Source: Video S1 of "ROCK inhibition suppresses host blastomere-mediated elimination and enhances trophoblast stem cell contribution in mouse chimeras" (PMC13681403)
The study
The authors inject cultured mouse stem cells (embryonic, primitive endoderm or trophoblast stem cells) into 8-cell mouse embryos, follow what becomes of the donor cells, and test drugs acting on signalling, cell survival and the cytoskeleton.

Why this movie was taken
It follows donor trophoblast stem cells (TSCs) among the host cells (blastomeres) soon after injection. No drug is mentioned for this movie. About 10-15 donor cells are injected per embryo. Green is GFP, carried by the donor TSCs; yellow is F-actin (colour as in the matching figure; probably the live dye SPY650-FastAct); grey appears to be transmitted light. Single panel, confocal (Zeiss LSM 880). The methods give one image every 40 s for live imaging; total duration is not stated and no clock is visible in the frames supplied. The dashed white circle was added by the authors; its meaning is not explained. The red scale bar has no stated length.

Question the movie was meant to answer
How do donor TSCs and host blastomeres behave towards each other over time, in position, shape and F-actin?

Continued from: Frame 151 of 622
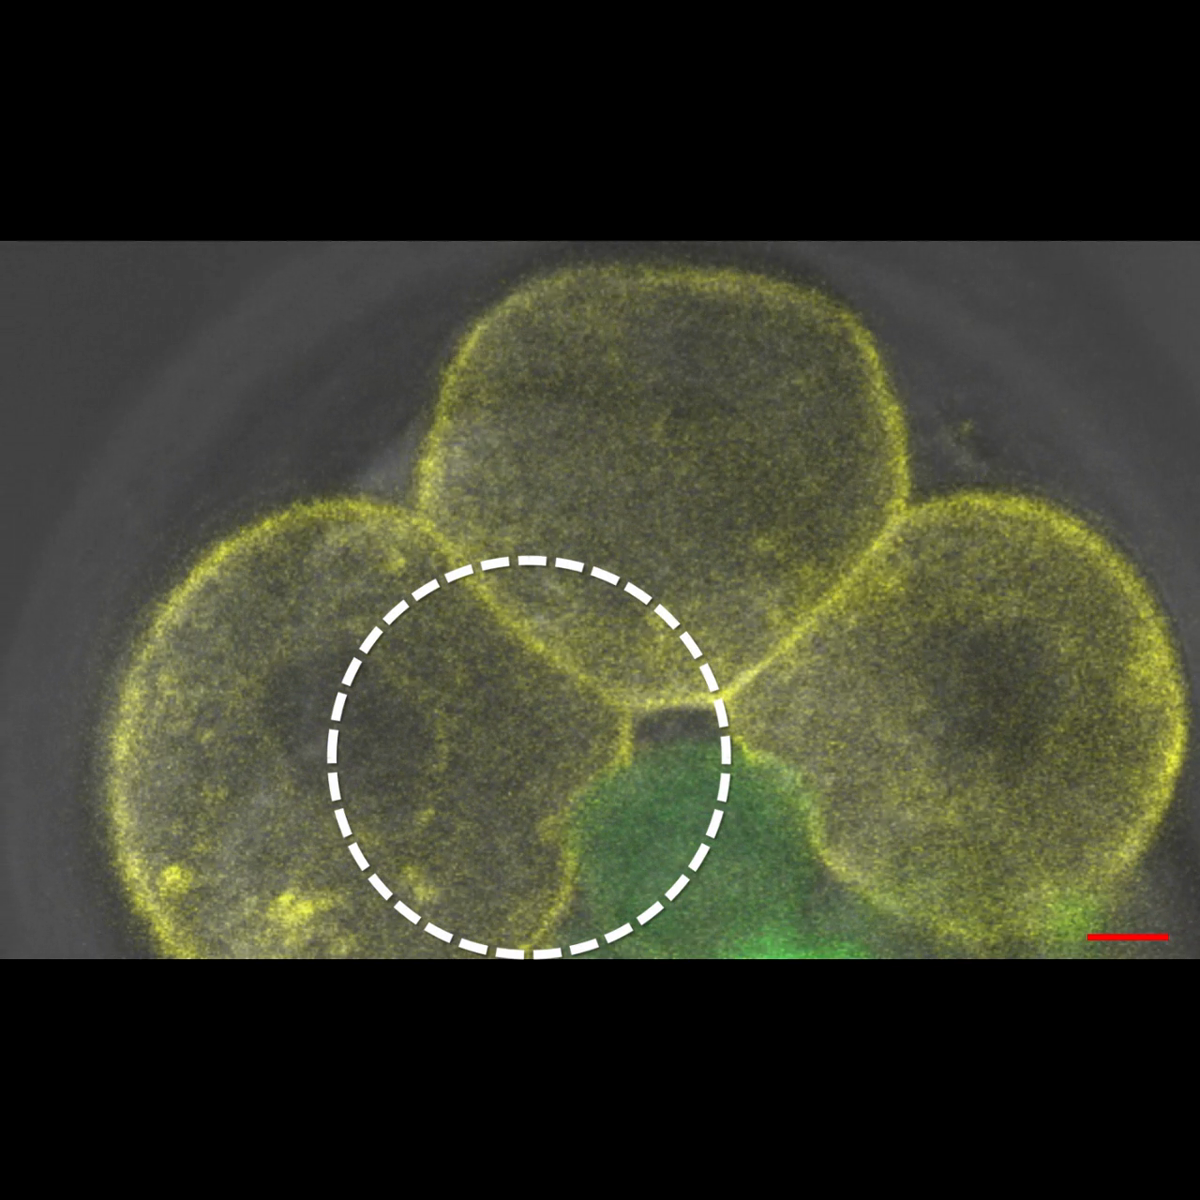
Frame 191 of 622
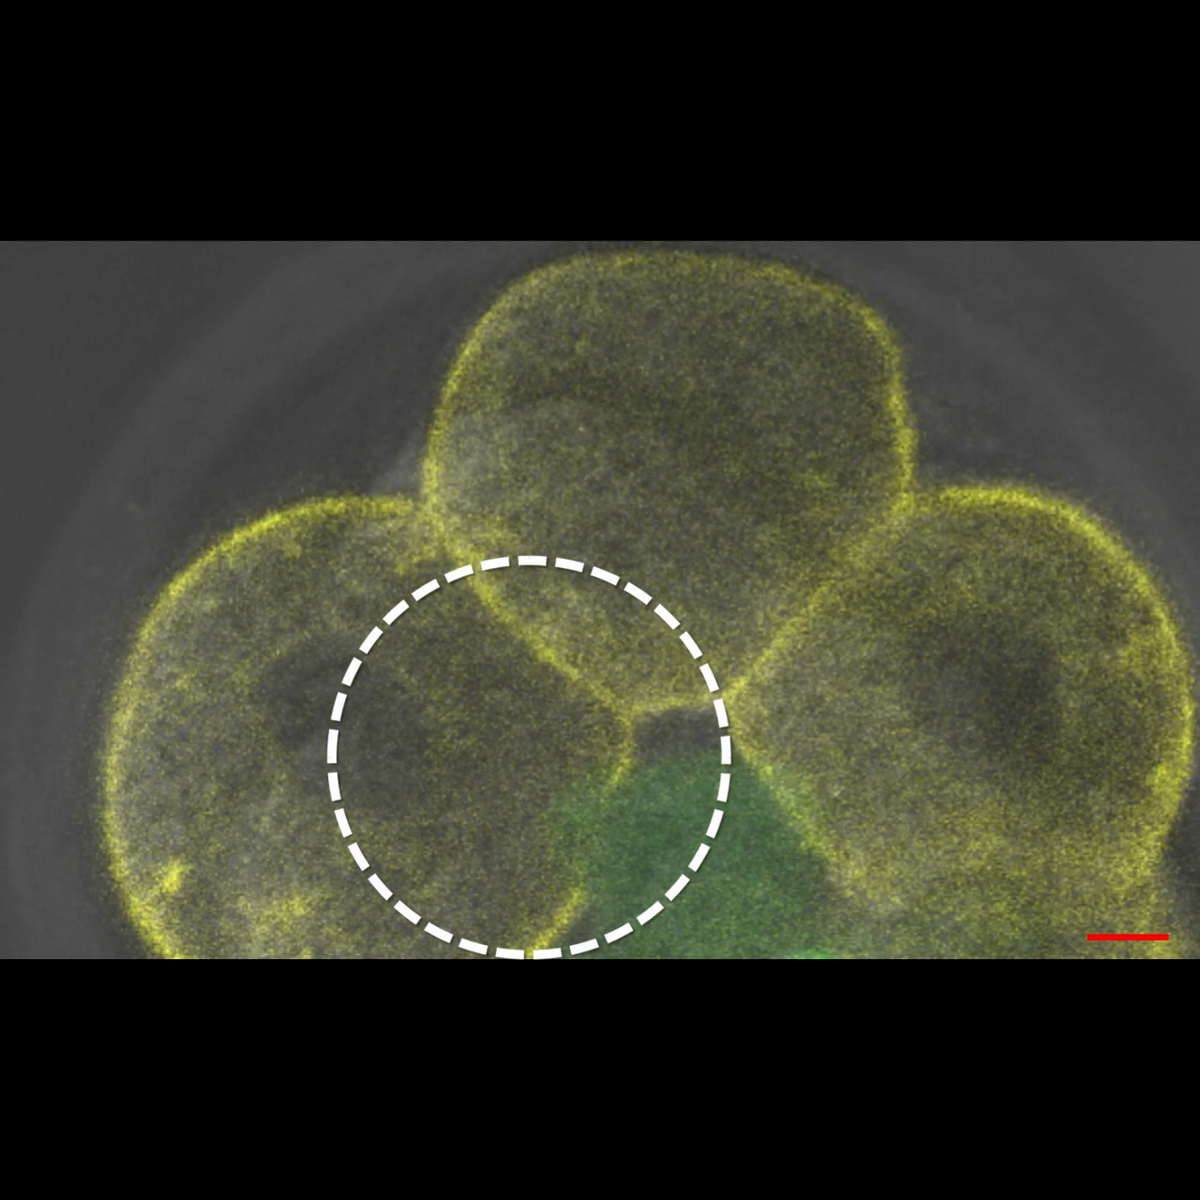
The central TSC now bulges across one host's border, and that host's F-actin line is interrupted where it does. The border was continuous around the notch before. In two steps its F-actin falls to about half there, close to the level of the host's cytoplasm, while the border just above and below stays sharp and in place. A general blur or depth shift would not spare those flanks, so local thinning of the host cortex, or its displacement by the donor, is likely. An oblique border could contribute, and one plane does not show engulfment or fusion.

On the other side, the blastomere above the outer donor now meets the central TSC along a nearly straight border instead of curving around it. The outer GFP vanishes as the nucleus-sized region beside it enlarges, and that blastomere's lower border merges with more F-actin-rich material, perhaps another cell. These changes suit a modest depth shift.

The slit beside the donor is no narrower, so my "fills more of the pocket" was probably level-dependent. The blastomeres' clefts and bulging surfaces persist, without clear compaction or donor expulsion.

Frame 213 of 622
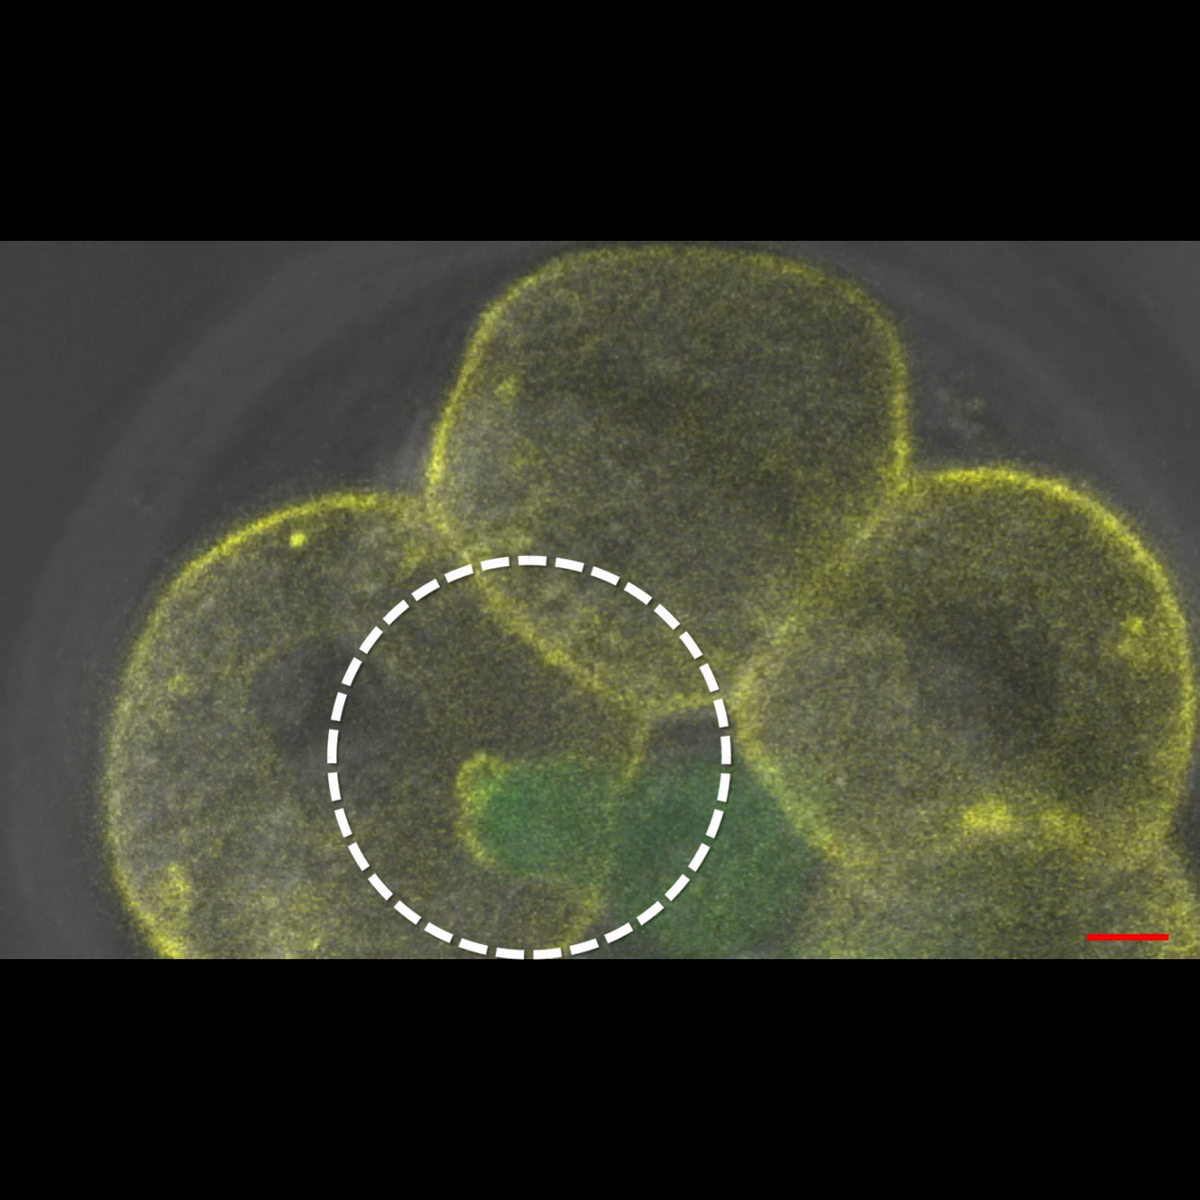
The central TSC is pushing a broad lobe into the host blastomere opposite the outer donor. The GFP-positive bulge lengthens in both steps, by about half again in the second, when its GFP doubles. GFP remaining in the gap falls by nearly a fifth at the same time, so the total hardly changes, as expected if one cell is moving its contents across. The pattern inside this host changes far more than that of the other blastomeres, which argues against a general depth shift. A second TSC already in a pocket is now the weaker reading, although the lobe is slightly brighter than the body outside.

An F-actin crescent caps the lobe's leading end, at least as bright as the host's outer cortex. It could be host actin forming a cup around the donor or the donor's own cortex. Entotic cells elsewhere bleb early and then build an actin-rich cup at their rear (PMC4091095); this crescent is at the front, so it fits a host phagocytic cup or a donor protrusion better. A faint line still crosses the GFP where the host border ran, so complete internalisation is not shown.

F-actin patches now mark the other blastomere's lower border, probably its contact with another cell. Compaction has not advanced.

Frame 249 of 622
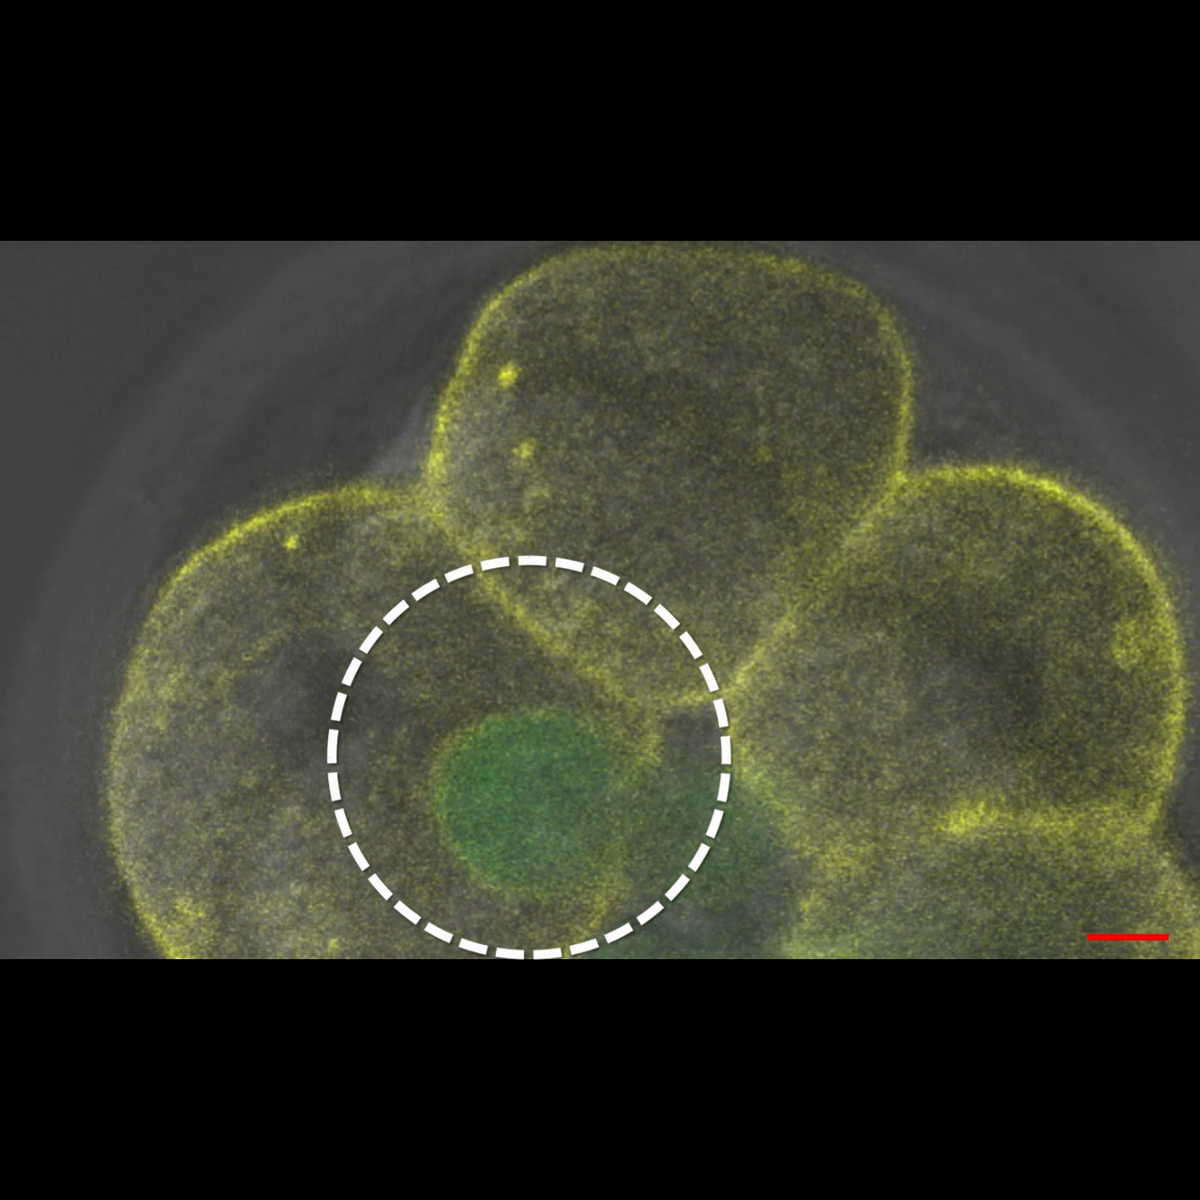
The TSC pours into the host blastomere and rounds up there, now almost surrounded in this plane. In one step the lobe becomes a large round body, its GFP nearly doubling, while GFP in the gap falls by more than a third; the total changes only by about a tenth. A faint GFP-positive part still joins the two across an opening about two-thirds as wide as the enclosed body. One donor passing through a constriction explains this better than a second donor revealed by depth, because the other hosts' profiles barely change.

The F-actin crescent at the leading end has become a thin rim, still brighter than the host's cytoplasm and visible around much of the donor. In macrophages engulfing large particles, actin likewise disassembles from the base of the cup while the cup advances (PMC4634337). The host may therefore be engulfing the donor, but the movie cannot say which cell owns the rim, and entosis-like entry driven by the donor remains possible. Host border segments persist beside the donor but fade between them, so a sealed vacuole is not shown. The host keeps its shape, with no visible lysis, and compaction has not advanced.

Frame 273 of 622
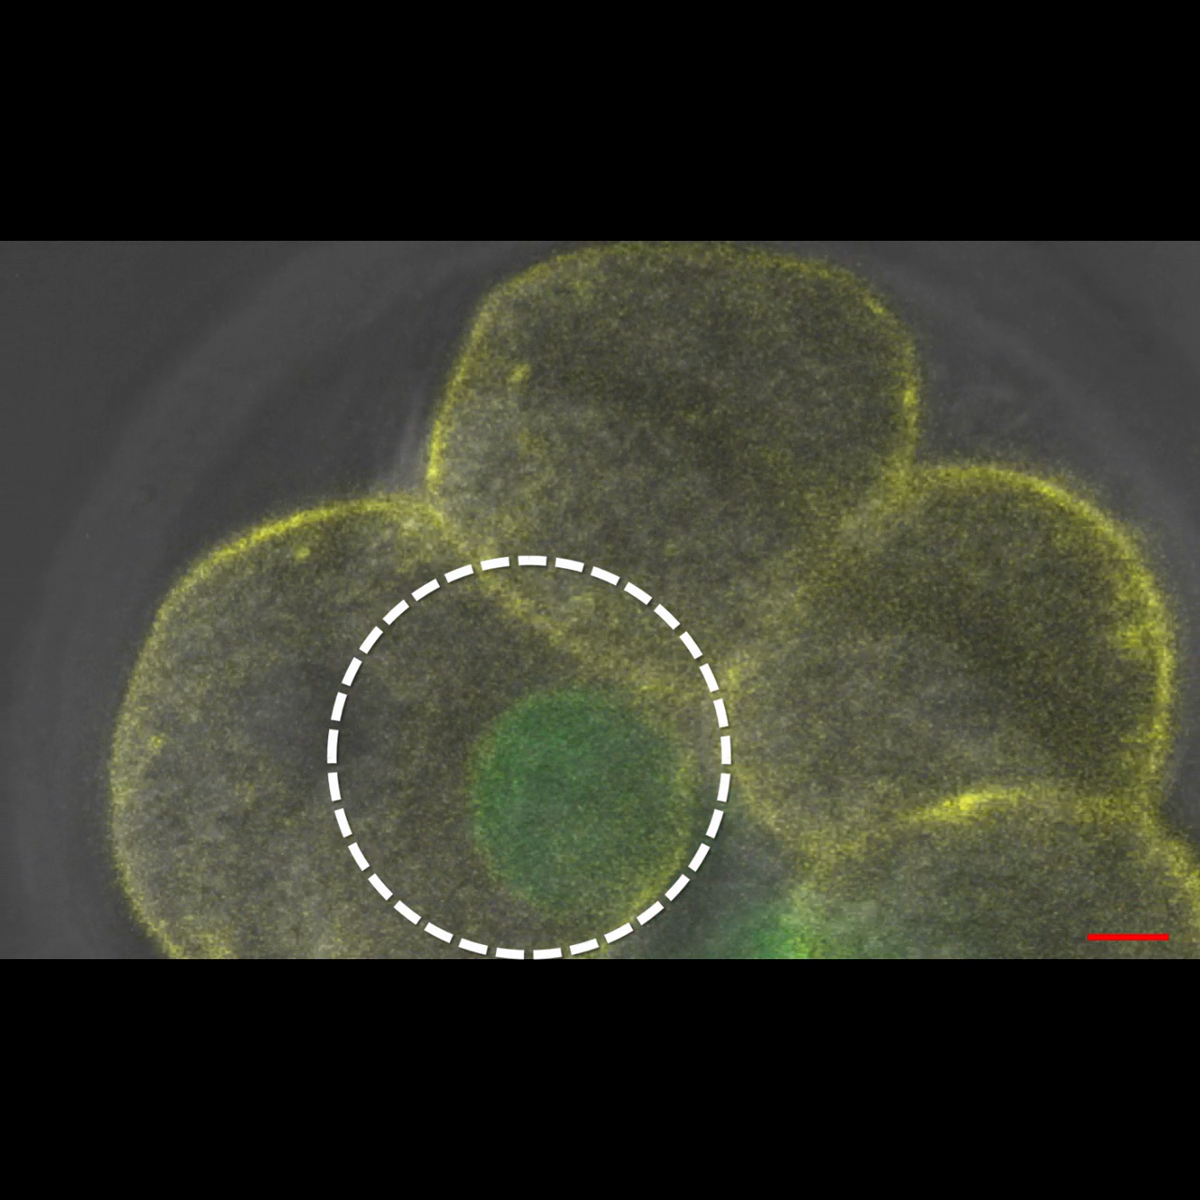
The host blastomere now appears to enclose the TSC, with only its own thin margin separating the donor from the central gap. In the first step the donor's profile widens while GFP beside it in the gap almost disappears, so the trailing part has very probably been drawn in. Then the donor becomes oval and lies closer to the gap, while the host margin bulges with it and F-actin forms a more continuous band along that side. The open stretch seen last time may therefore have closed. In macrophages, actin also remains longest where a large phagosome seals (PMC4634337), which this band resembles, though one plane cannot exclude an opening above or below.

A small depth shift may also contribute, because the contact between the middle blastomere and the one beside it blurs. The GFP that brightens lower in the gap is separate from the donor that moved in, being divided from it by a nearly GFP-free space, and is probably another TSC still outside the host.

Elsewhere, the lower blastomere's contact with its neighbour changes from a diffuse, nearly straight band to a sharp, F-actin-rich arch. The lower cell may be pressing upward, or the section may cut their contact more squarely. Clear compaction is still absent.

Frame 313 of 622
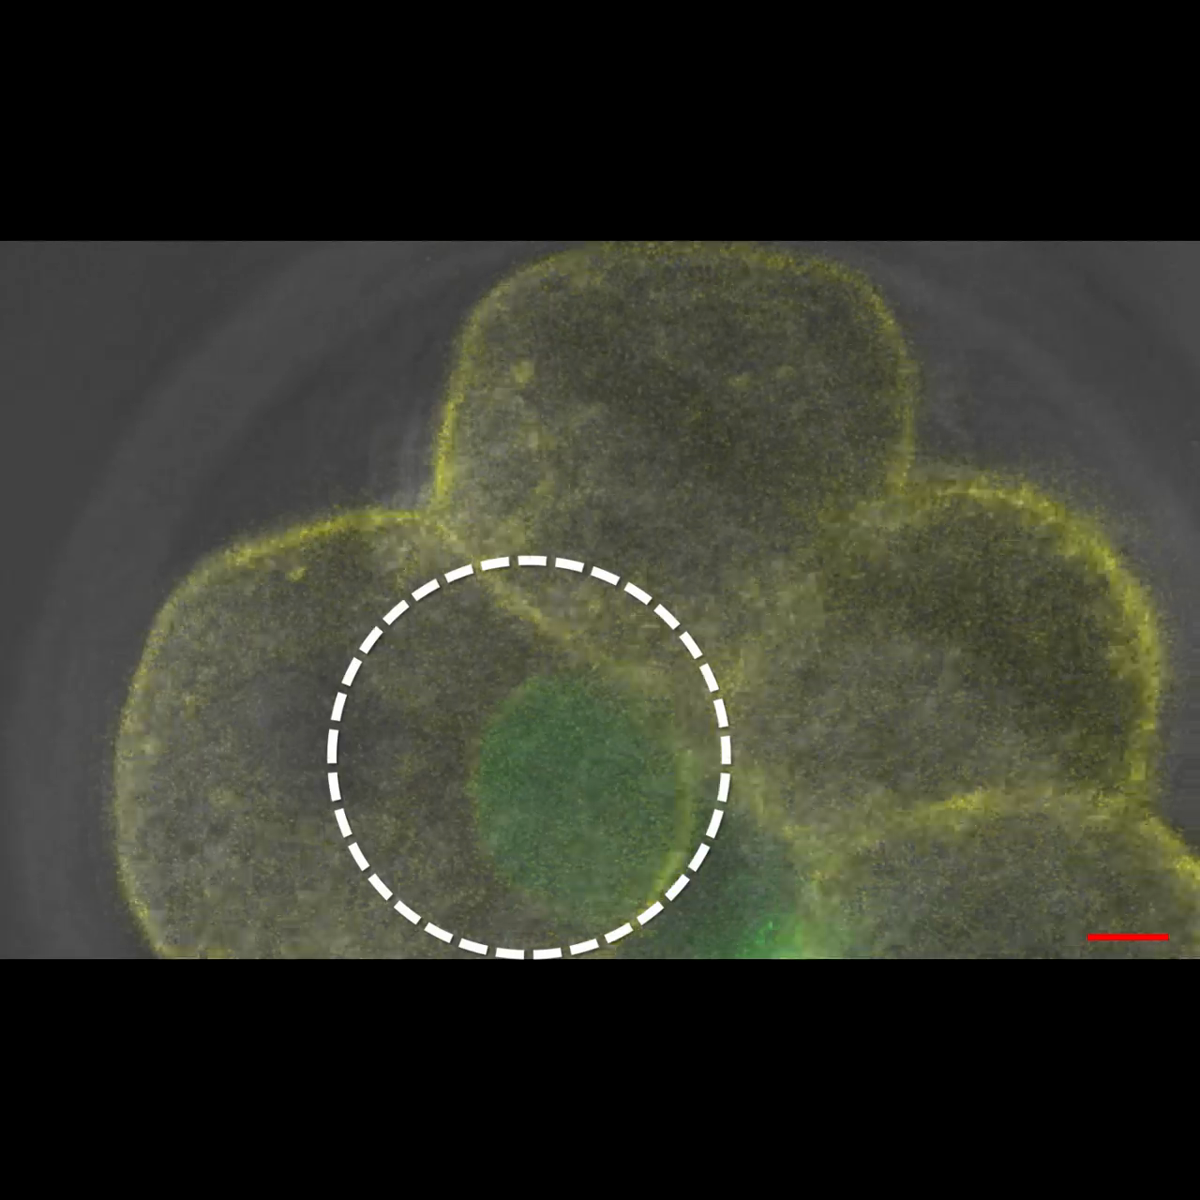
The TSC stays inside the host blastomere's outline as a rounded-to-oval body of nearly constant size, despite two more steps that alter the neighbouring cells. Its persistence suggests stable residence in a host pocket rather than a chance overlap. F-actin still follows the host margin between donor and central gap, now as a narrower line; it may be host cortex, donor cortex or both pressed together. The donor's GFP stays within a distinct border, so there is no sign of lysis or of its contents mixing with host cytoplasm, though sealing above and below remains unproven.

GFP in the gap behaves independently: it brightens into a compact body in the first step, then dims and spreads in the second, while the enclosed donor barely changes. This strengthens the case for a separate TSC outside, probably shifting in depth relative to the plane.

The lower blastomere keeps its arched contact, but the bright F-actin there fades, partly through image smoothing, so that enrichment was not a stable feature. Clefts persist, without clear compaction.

